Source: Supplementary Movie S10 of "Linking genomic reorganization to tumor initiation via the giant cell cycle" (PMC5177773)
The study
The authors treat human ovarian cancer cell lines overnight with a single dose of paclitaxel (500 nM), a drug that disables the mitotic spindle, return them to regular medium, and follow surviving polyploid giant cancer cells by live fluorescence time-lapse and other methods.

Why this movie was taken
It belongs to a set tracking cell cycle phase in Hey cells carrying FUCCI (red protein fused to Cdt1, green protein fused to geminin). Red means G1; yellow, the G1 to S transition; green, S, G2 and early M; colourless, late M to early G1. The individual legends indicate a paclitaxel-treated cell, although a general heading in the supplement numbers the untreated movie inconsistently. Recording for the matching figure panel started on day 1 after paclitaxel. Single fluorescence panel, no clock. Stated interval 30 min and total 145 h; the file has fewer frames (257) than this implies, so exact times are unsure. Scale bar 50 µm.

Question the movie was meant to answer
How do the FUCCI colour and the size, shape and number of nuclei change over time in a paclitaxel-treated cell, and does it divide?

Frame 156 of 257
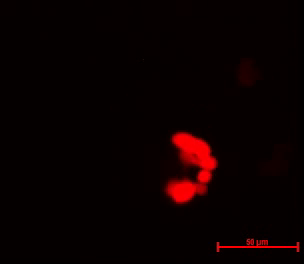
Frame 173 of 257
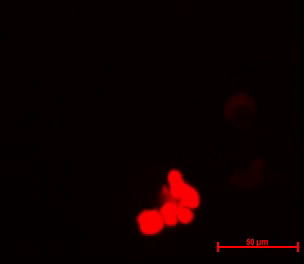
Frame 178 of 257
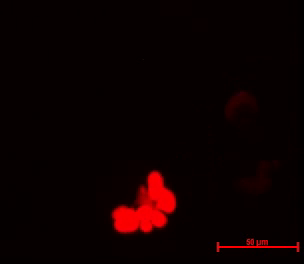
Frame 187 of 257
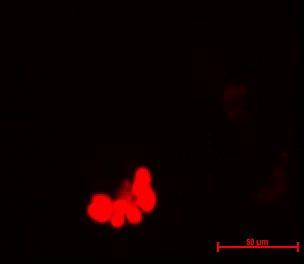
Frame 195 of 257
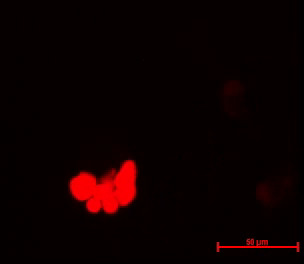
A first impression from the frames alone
The nuclear group travels a closed clockwise loop while the arc's open side turns the same way by roughly half a turn. Seen: the group moves down the field, then to one side, back up and across, ending close to where it was at frame 146. The loop is roughly 50-65 µm across. Over the same period the arc's open side turns progressively clockwise by about 180 degrees and increasingly faces the direction of travel, so the nuclei form a convex rear. The faint neighbours do not share the path, which argues against stage drift. The notes record each turn separately but not the consistent direction. Inference: a long-lived, asymmetric polarity machinery, perhaps a centrosome and Golgi in the concavity with the nuclei trailing, steers the G1-like giant cell persistently to one side.

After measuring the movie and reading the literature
Giant cell's nuclei crawl one clockwise circle
In one drug-surviving giant cancer cell, the horseshoe of nuclei went once around a nearly closed clockwise circle about 70 micrometres wide while its open side turned the same way and came to point straight ahead; four comparable cells in three other movies did not circle.

Counts first: one cell circles; none of four comparable multinucleated cells in three other movies does. The tests that would settle the mechanism, membrane, actin and centrosome labels in many cells, cannot be run on this material.

Late in this movie the surviving giant cell has its nuclei in a horseshoe. From frame 146 to 257 the horseshoe's centre travels a nearly complete clockwise circle: radius about 35 um, sweep 345 degrees, path about 198 um, ending 12.5 um from its start. Two neighbours are almost still during much of the loop, so drift is excluded. Matching frames to Figure 3D suggests the loop took about 27 hours.

The open side also turns clockwise, by 185 degrees, but smoothly only from about frame 156. Just before, one gap in the ring of nuclei closes and another opens, a rearrangement rather than a turn. The open side starts 84 degrees inside the heading and ends aligned with it. The first reader's description holds with that correction.

A faint haze, probably cytoplasm, is brighter on the open side in nearly all frames, beyond symmetric glow. The same bias appears in three of four other cells but reverses in the fourth, and in S4 it weakens with a lower nuclear threshold. S4 has nuclei round one tubulin focus. The natural reading is an ordinary polarised crawling cell, nuclei towards the back, making one long turn. The cell outline, centrosome and Golgi were not seen here; their roles are inferred.

A lasting machinery steering the cell to one side is not supported. The same cell showed no clockwise bias earlier. After detrending, the heading changes first and the arc follows about eight frames later, and misalignment barely predicts turning (r 0.29). Unbiased persistent walkers loop in 0.4 to 10% of fixed windows; with turns as one-sided as these, in 0.9 to 2.5% when any start is allowed. That is unusual, but it is one cell chosen after viewing, and at finer steps the turning is less one-sided. Unlabelled neighbours could also have guided it.

The source text passages, Figures 2 and 3 and the supplements do not report movement; Figure 3D skips nearly the whole loop. Slow, persistent migration of paclitaxel-surviving giant cells is published, as is directional movement in this line. What remains new is a single example of a closed loop with a co-rotating nuclear horseshoe; my literature search was limited.

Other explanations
These concern the cause of the turn and can coexist with the crawling account.
1. Chance turn of an unbiased but persistent walker (about 55%). For: 1 of 5 cells, chosen after viewing; no earlier bias; simulated walkers loop in 0.4-10% of fixed windows. Against: 11/12 one-sided turns in a loop occur in 0.1-0.3% of fixed windows, 0.9-2.5% with any start; criteria were set after seeing the data and the walk is a simple one.
2. Guidance by unseen cells or substrate (about 25%). For: only FUCCI-positive nuclei are visible, so the loop centre could be occupied; the cell comes close to a neighbour at the end. Against: visible neighbours lie 64-85 um from the loop centre, none seen inside.
3. Intrinsic chirality or lasting asymmetric steering (about 8%). For: one-sided turning; open side starts inside the turn. Against: no earlier bias, 0 of 4 others, arc lags heading.
4. Nuclei circulating inside a stationary giant cell (about 10%). For: outline not imaged. Against: haze moves with the arc; 70 um excursions.
5. Stage or crop drift (<2%). Against: neighbours do not share the path.

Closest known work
Nearest opened: PMC6085392 (passages): MDA-MB-231 giant cells surviving paclitaxel migrate more slowly but about 35% more persistently. Same: drug-induced giant cells, persistent crawling. Differs: population MSD over 12 h; no circular path or nuclear-arc orientation in the passages read.
PMC13455339 (passages): paclitaxel-induced HEY and MDA-MB-231 giant cells; most move directionally in scratch wounds, vimentin often polarised to the leading edge. Same line and drug; no circling or nuclear-arc orientation in the passages read.
PMC9960874 (passages): giant-cell cytoskeleton and locomotory genes; no nuclear-arc orientation.
Abstracts only: PMC10531202 (tetraploid motility); PMC6527183 and PMC10942803 (chirality from organelle position).
Left as new: a single example of a closed loop with a co-rotating horseshoe of nuclei.

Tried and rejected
Stage drift and duplicate frames. Symmetric optical glow as sole source of the haze. Smooth arc turning from frame 146 (jump at 151-156). Clockwise bias throughout the movie. Open-side-forward as a general rule: only 1 of 4 other cells beat its shift null, weakly. Cytoplasm always on the open side: reversed in S11 top right. Arc steers heading: lag runs the other way; the lag rests on about 90 autocorrelated frames in one cell. Arc angles before frame 146 come from a compact cluster and were not used. Two script runs stopped part-way and their missing parts were redone.

